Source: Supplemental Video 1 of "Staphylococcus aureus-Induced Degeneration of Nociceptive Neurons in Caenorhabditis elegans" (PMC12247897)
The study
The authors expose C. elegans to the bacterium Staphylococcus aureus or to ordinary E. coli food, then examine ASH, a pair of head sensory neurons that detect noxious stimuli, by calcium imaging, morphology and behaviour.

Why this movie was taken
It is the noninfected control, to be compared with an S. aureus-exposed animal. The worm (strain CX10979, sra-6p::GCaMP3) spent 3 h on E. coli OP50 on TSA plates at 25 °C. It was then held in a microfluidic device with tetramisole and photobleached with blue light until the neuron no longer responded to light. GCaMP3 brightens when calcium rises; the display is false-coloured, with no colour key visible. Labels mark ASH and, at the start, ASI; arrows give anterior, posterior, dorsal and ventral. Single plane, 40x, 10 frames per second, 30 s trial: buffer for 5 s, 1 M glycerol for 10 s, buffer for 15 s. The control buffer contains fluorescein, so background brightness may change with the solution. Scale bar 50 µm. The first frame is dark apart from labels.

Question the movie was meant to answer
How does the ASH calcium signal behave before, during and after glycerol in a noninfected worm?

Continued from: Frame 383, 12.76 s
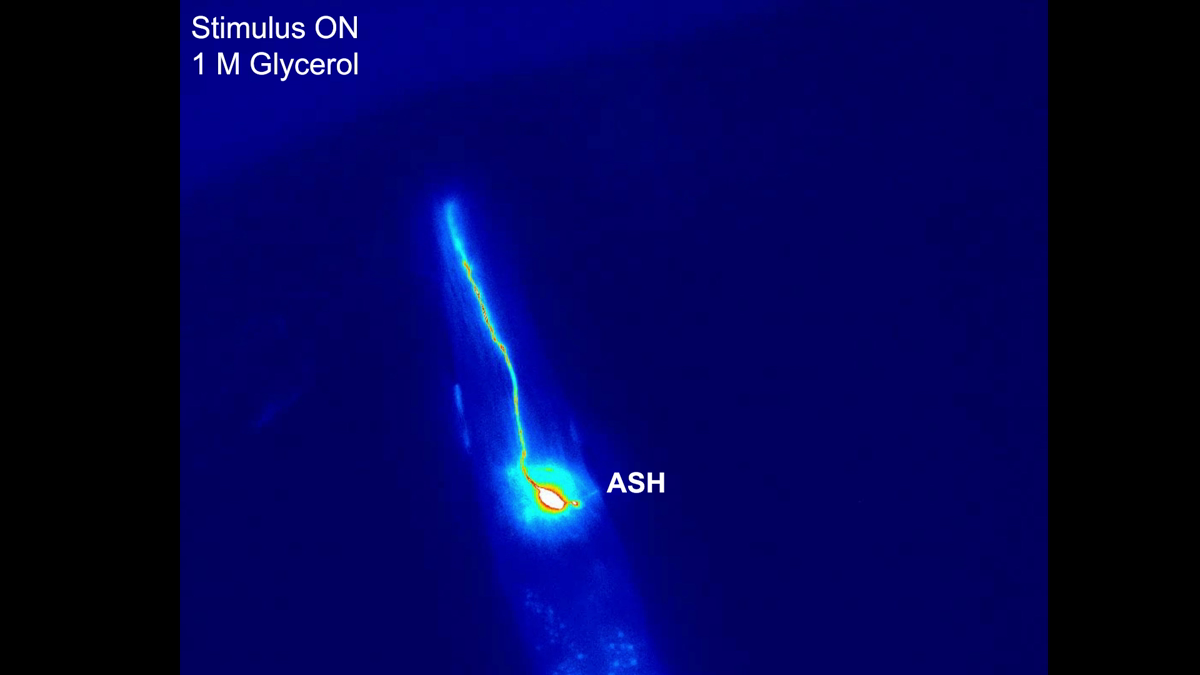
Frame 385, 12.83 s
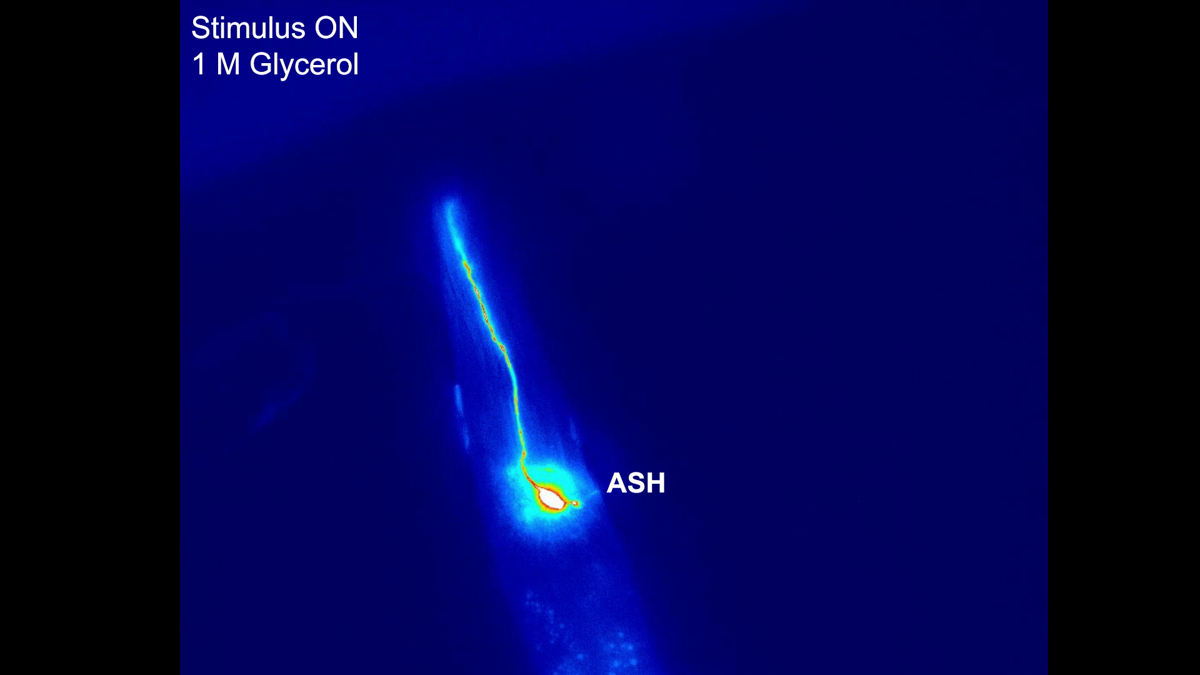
ASH shows no visible change over this 0.07 s, which is less than one camera interval at 10 frames per second. Calcium remains high in the dendrite and at the start of the axon, glycerol is still at the nose, and small differences along the dendrite are no larger than flicker. The soma is still beyond the display range.

This step neither supports nor weakens the faint anterior dimming suggested earlier, because GCaMP3 could not report much of a fall in calcium so quickly. ASH is probably still being depolarised by its cilium, with calcium entry close to balancing removal. With about 2 s left before the scheduled switch to buffer, and probably a further half second before buffer reaches the nose if delivery lags as it did at onset, any decline before the glowing buffer returns would point to adaptation or bleaching, not to stimulus removal.

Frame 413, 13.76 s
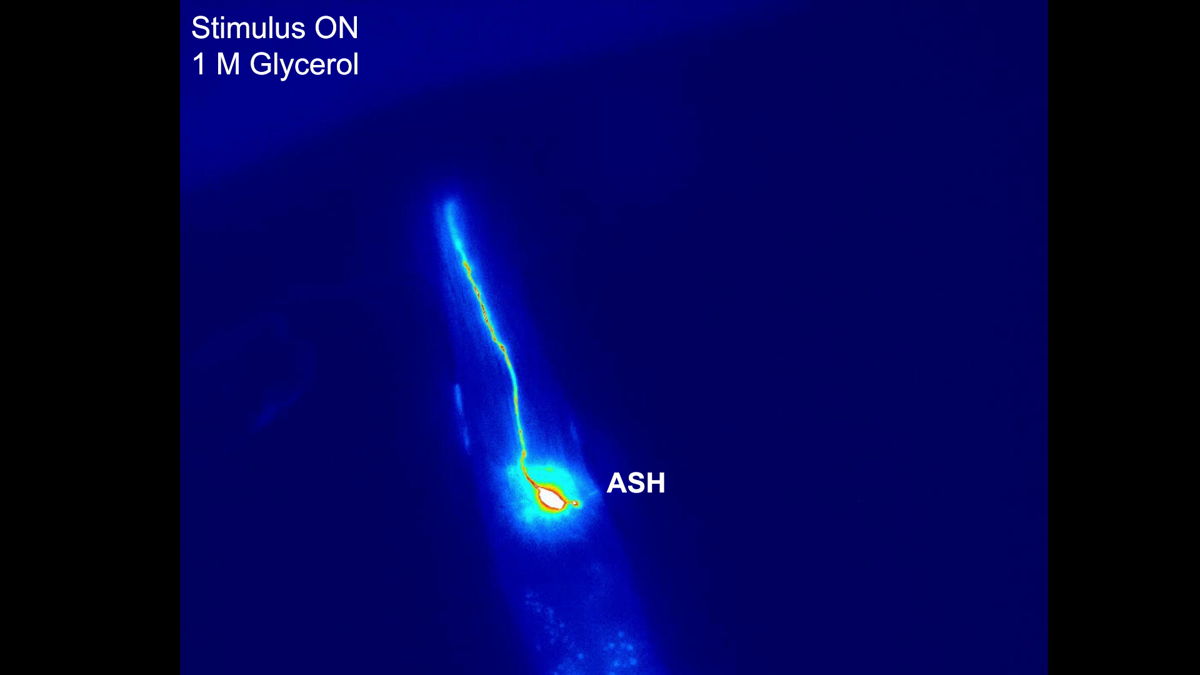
[13.76 s] ASH is still holding its calcium high about 8 s after glycerol arrived. The dendrite and start of the axon stay far above rest, and the glow around the soma persists. Over this 0.9 s the dendrite and that glow are at most marginally dimmer, with no step. The dim stream still covers the nose, so any decline would have begun before washout.

Continued transduction at the cilium is probably keeping calcium entry close to removal. A slow sag, if real, fits mild adaptation or gradual channel inactivation, but bleaching under continuous blue light would look much the same. The soma is still beyond the display range and cannot decide between them. What is now better supported is that this uninfected ASH gives a sustained response, not a brief transient that ends while the stimulus is present.

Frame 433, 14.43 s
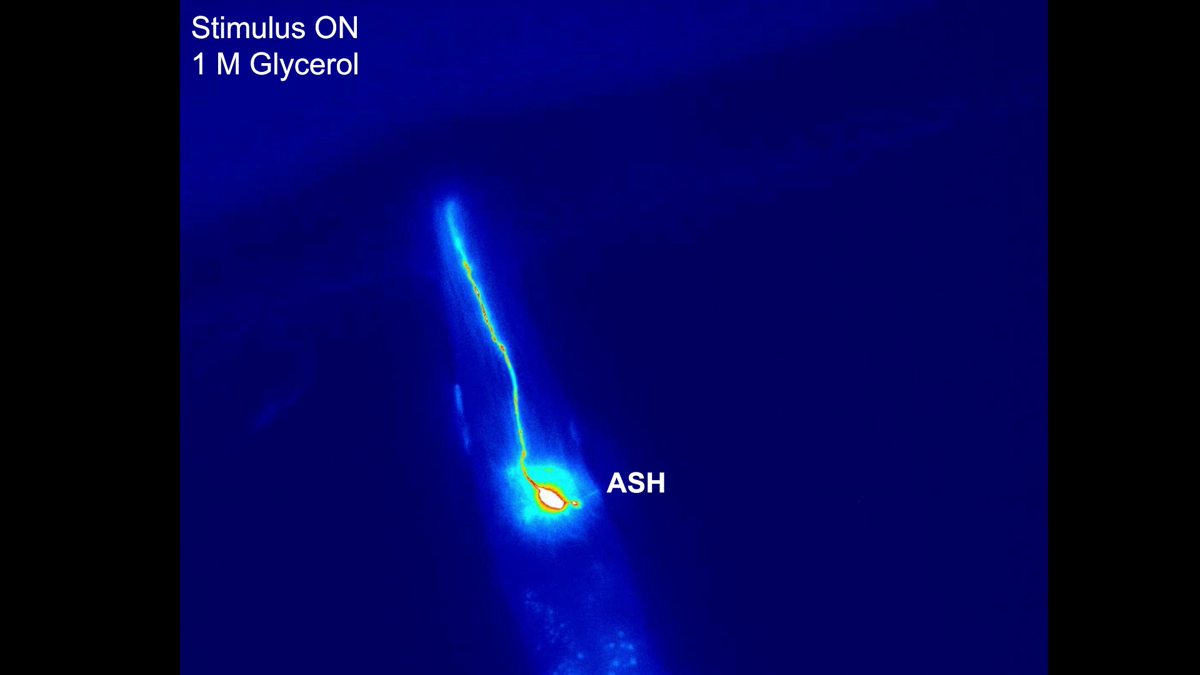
ASH is still holding its calcium high while the fluid around its nose begins to shift. From about 13.8 s a faint glowing streak lies across the channel just behind the nose tip, then weakens and spreads. By 14.43 s the fluorescent buffer on the far side has also edged closer. The nose tip still appears to sit in the dim stream, so the cilium probably remains in glycerol, though perhaps slightly diluted at the edges. Because this precedes the scheduled 15 s switch, it could be a flow fluctuation or washout starting early through a timing offset, and my earlier estimate of when buffer returns is now uncertain.

The dendrite, the start of the axon and the glow around the soma do not change beyond flicker, and the soma remains beyond the display range. ASH is therefore probably still depolarised by osmosensory drive. Any later fall should be timed from when buffer actually covers the nose, not from the on-screen label.

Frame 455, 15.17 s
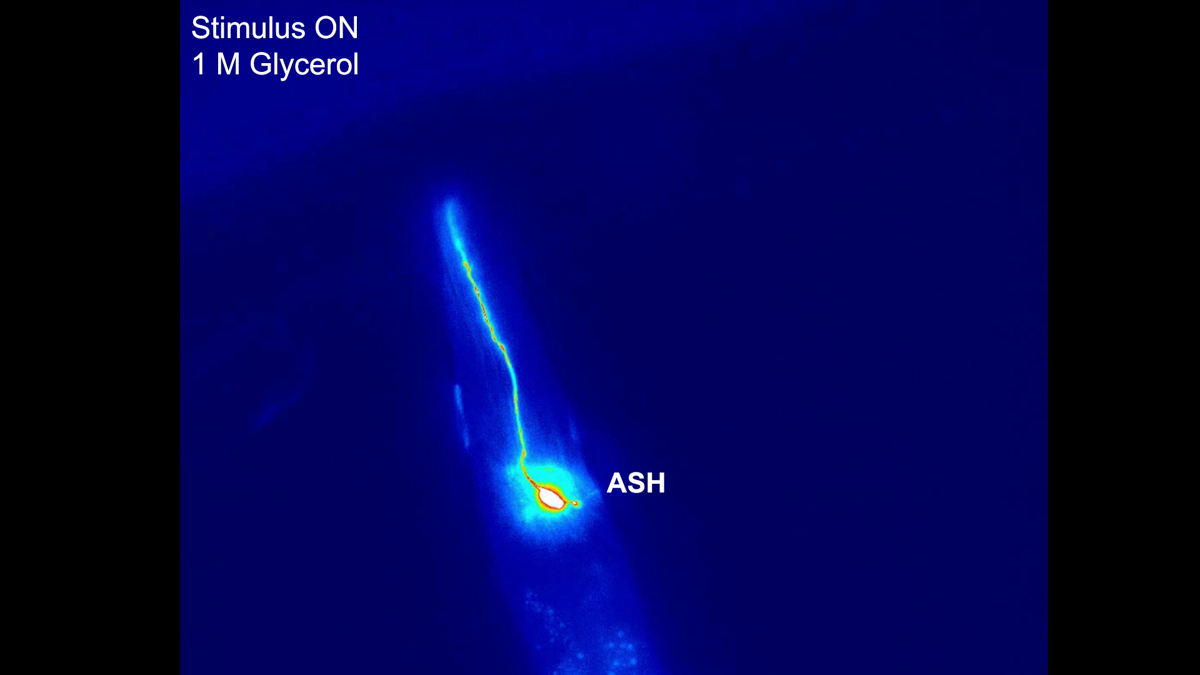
ASH is still holding its calcium high about 9.6 s after glycerol arrived, and its nose remains in the dim stimulus stream. The faint streak behind the nose tip has faded, and the glowing buffer on the far side has drawn back a little. The disturbance seen in the last interval was therefore a passing flow fluctuation, not washout starting early, and no separate dip stands out in the dendrite.

The slow sag under glycerol continues, most clearly in the dendrite. Since about 10.5 s its anterior half has lost roughly a seventh of its displayed signal, more of it nearer the soma, although it remains several times above rest. The resting dendrite did not drift under the same light, and the gut granules are steady, so partial adaptation of transduction or inactivation of calcium channels is probable. Calcium-bound GCaMP3 absorbs more blue light and could bleach faster, so bleaching is not excluded. Continued transduction at the cilium is probably still sustaining calcium entry.

The scheduled switch has just passed without buffer reaching the nose. If delivery lags as it did at onset, washout should arrive at about 15.5 to 15.6 s, so the persistent signal does not yet show slow recovery.

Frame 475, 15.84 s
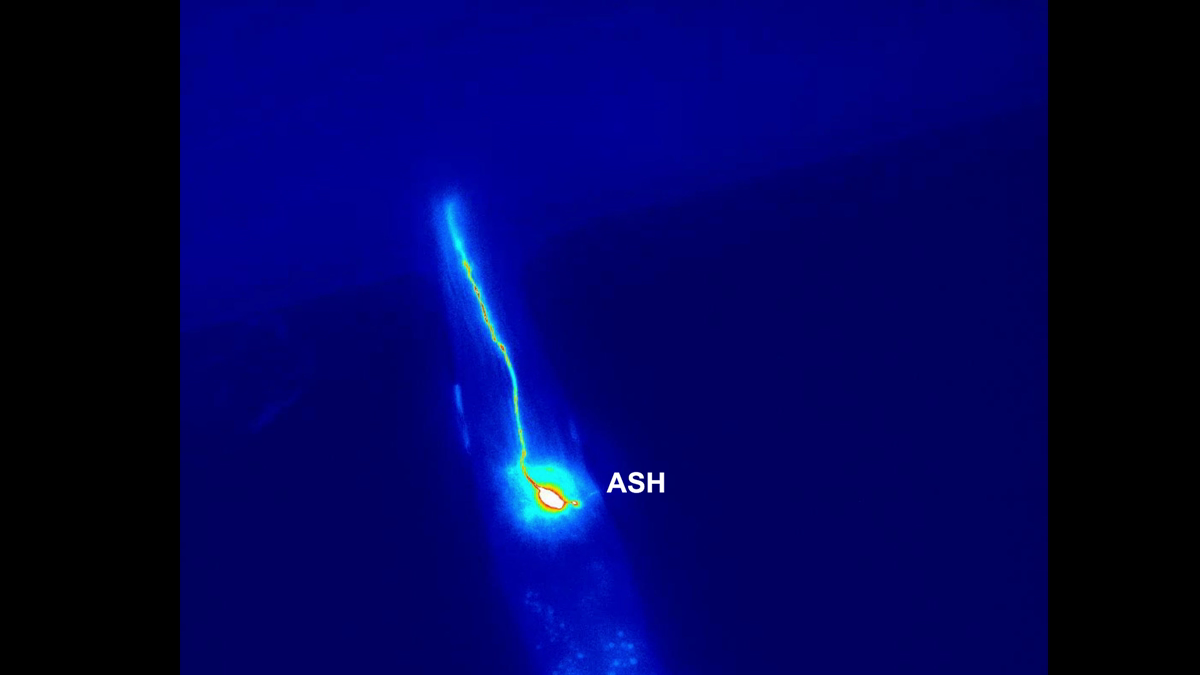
ASH still holds its calcium high, although glycerol is now being washed from its nose. Strongly fluorescent fluid swept over the nose between 15.27 and 15.40 s, slightly sooner than I predicted. It then narrowed to a band around the nose and cleared by about 15.73 s, leaving a weaker, even glow by 15.84 s. This probably marks control buffer crossing during the flow switch before a steadier buffer stream settles, though the brief dim phase could have carried some residual glycerol.

The dendrite tip brightened only while bathed in this fluid, so that is outside fluorescein and not calcium. The dendrite further back, the start of the axon and the glow around the soma do not change beyond flicker, and the soma is still beyond the display range.

Osmosensory drive at the cilium has probably begun to fall, but calcium clearance and GCaMP3 decay would hide this for several hundred milliseconds. In other work, ASH can also respond to glycerol removal; no such second rise is visible yet.

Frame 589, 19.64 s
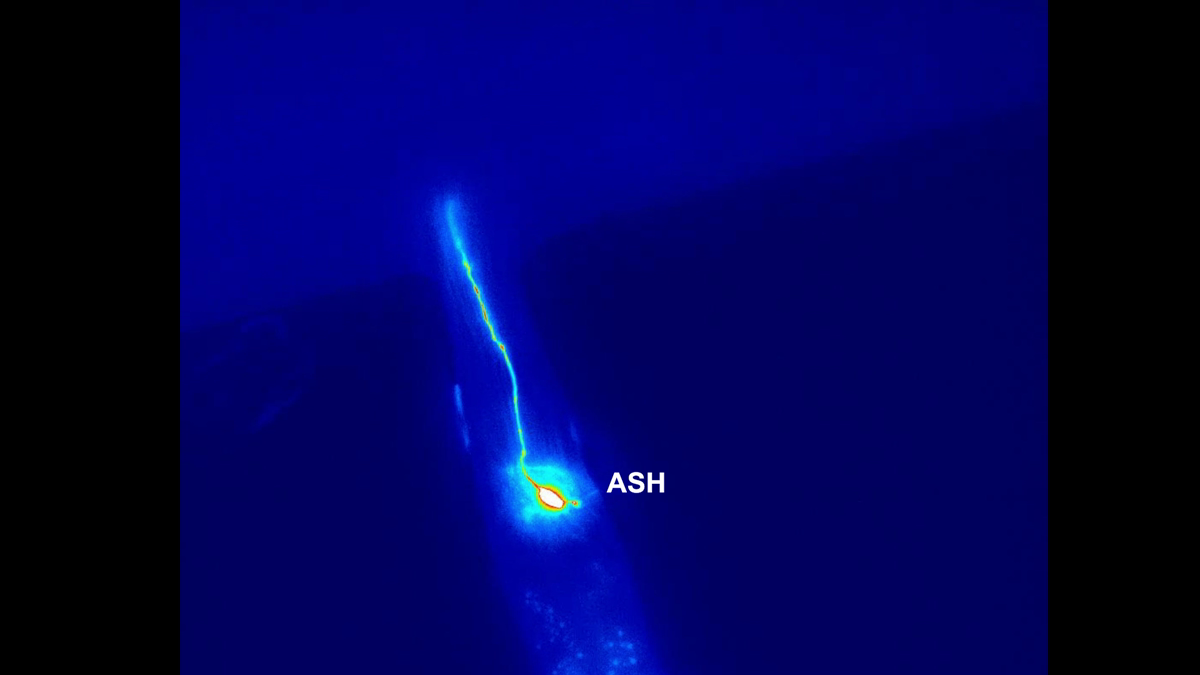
ASH is beginning to recover, but only after a delay. For about 3 s after buffer swept the nose its calcium stays near the glycerol level, sagging no faster than before. The fall then steepens together in the soma, nerve-ring band and dendrite, between about 18.1 and 18.9 s. By 19.64 s the dendrite has lost about a quarter to a third of its displayed signal, its brightest anterior spots have shrunk, and the soma's clipped core and the glow around it are contracting. The soma remains beyond the display range.

An even glow around the nose from about 16 s fits a settled buffer stream, so continued glycerol flow is an unlikely cause of the delay, and GCaMP3 decay alone would not hold the signal for 3 s. Probably calcium entry outlasts the stimulus, through residual glycerol in the amphid pore or lingering depolarisation. In other work, ASH gives a second calcium rise when 1 M glycerol is removed (PMC5138595). No separate peak appears here, but a weak removal response could help bridge these seconds. Near-saturated sensor could also hide the first part of a fall.

The onset of the fall is too sharp for bleaching, and the gut granules and head position stay steady.

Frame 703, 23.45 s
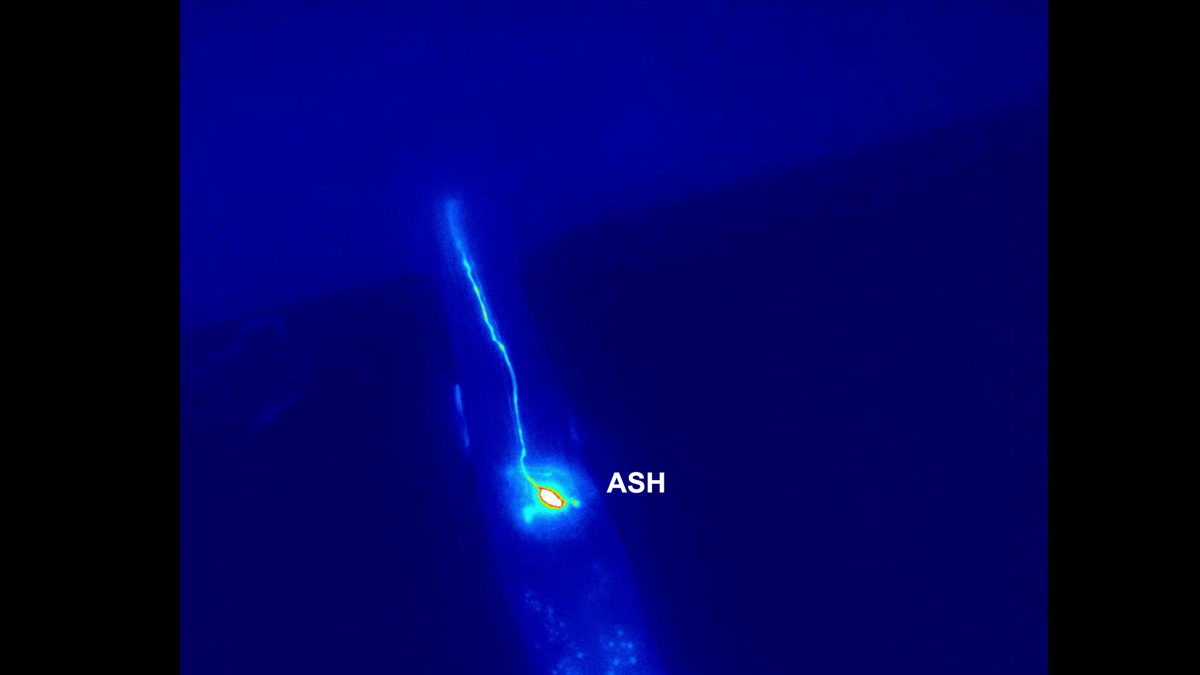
ASH is now clearly recovering, about 8 s after buffer first swept its nose, but its calcium has not returned to rest. The dendrite loses over half its remaining displayed signal: the anterior hot spots are gone by about 22 s, and the start of the axon dims too. The soma's clipped core shrinks by about a quarter and the surrounding glow contracts, so the cell body is probably falling as well.

ASI does the opposite. From about 20.6 s the dim body dorsal to ASH brightens while the glare around it fades, so it is not simply being unmasked; its calcium is probably rising. In other work, active ASH suppresses ASI's response to food signals (PMC5931959), so release from that inhibition as ASH quiets would fit. A direct ASI response to the change of solution would fit too.

ASH's fade far outpaces the sag during glycerol under the same illumination, while the gut granules and head hold steady. Bleaching or focus drift is therefore unlikely to be the main cause. Probably the cilium's osmosensory drive has ended, voltage-gated calcium entry is subsiding, and pumps and exchangers are clearing the load. A second rise on glycerol removal remains absent in ASH, though a small one could hide in the clipped soma.

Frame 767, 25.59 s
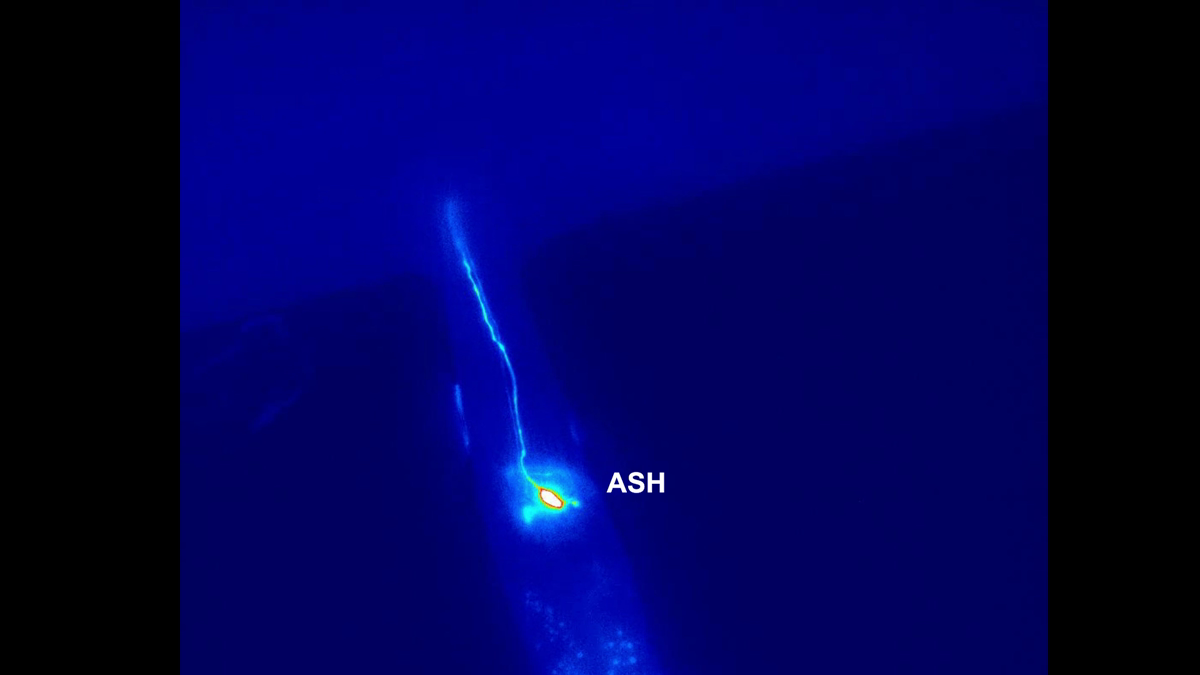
ASH continues to recover without a step, but about 10 s after buffer first swept its nose its calcium is still above rest. The dendrite dims further along its whole length, now more slowly than in the preceding seconds, and the start of the axon and the glow around the soma weaken. The soma is still beyond the display range, so its own rate of fall cannot be read. GCaMP3 decay alone should be largely over by now, so this long tail probably reflects slow calcium clearance, perhaps with some remaining entry.

ASI holds its raised signal while ASH fades. A faint process running beside ASH's dendrite also stands out more strongly against its surroundings than it did before glycerol, so it has probably brightened itself and is not merely uncovered. It is probably ASI's dendrite in the same amphid bundle, and a rise in both body and process supports a real calcium increase in ASI. Because ASH's glare overlaps both, the size of that increase is uncertain.

Gut granules and head position stay steady, which argues against drift, although bleaching could add to ASH's gentle fade. ASH shows no second rise to glycerol removal.

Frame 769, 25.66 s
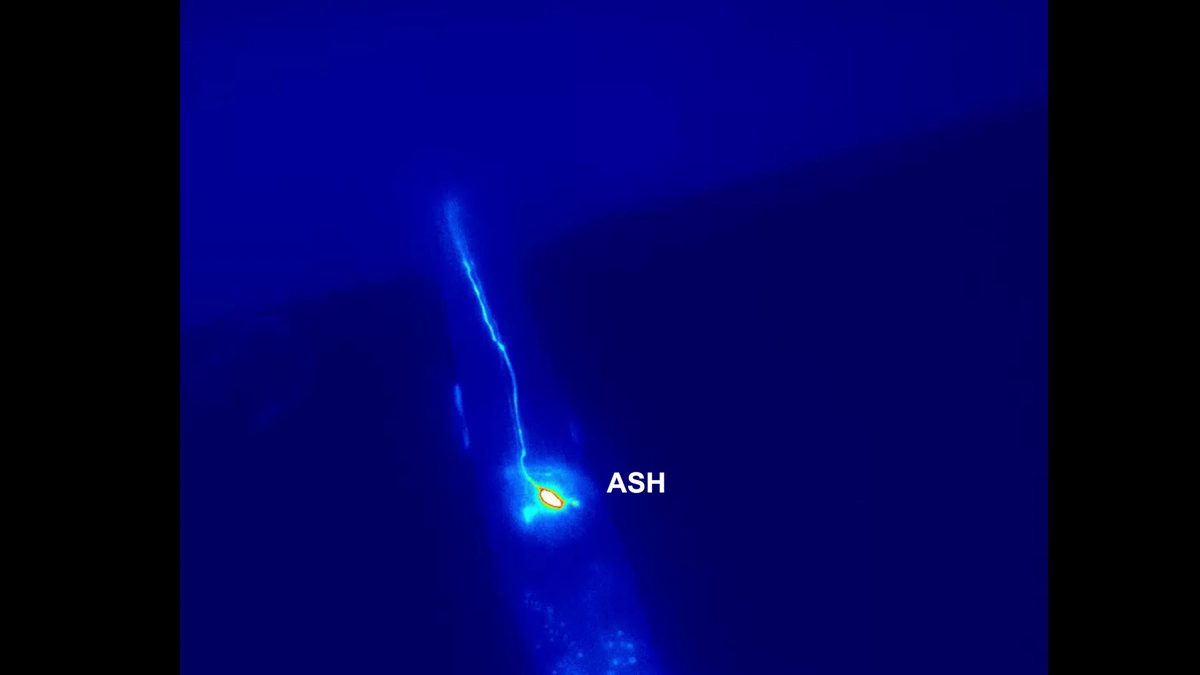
[25.66 s] ASH shows no visible change over this 0.07 s, which is less than one camera interval: its calcium is probably still above rest and falling too slowly for so short a step to reveal. The dendrite's anterior half looks marginally softer, but the faint background texture smooths out at the same moment, so this is an image-processing effect and not a drop in calcium. The start of the axon and the glow around the soma are unchanged, and the soma is still beyond the display range.

The nose remains in an even buffer glow, so there is no sign of renewed stimulation. This step neither supports nor weakens slow calcium clearance as the cause of the long tail. The remaining four seconds or so of the trial will better show whether the dendrite keeps declining toward its resting signal or levels off above it.

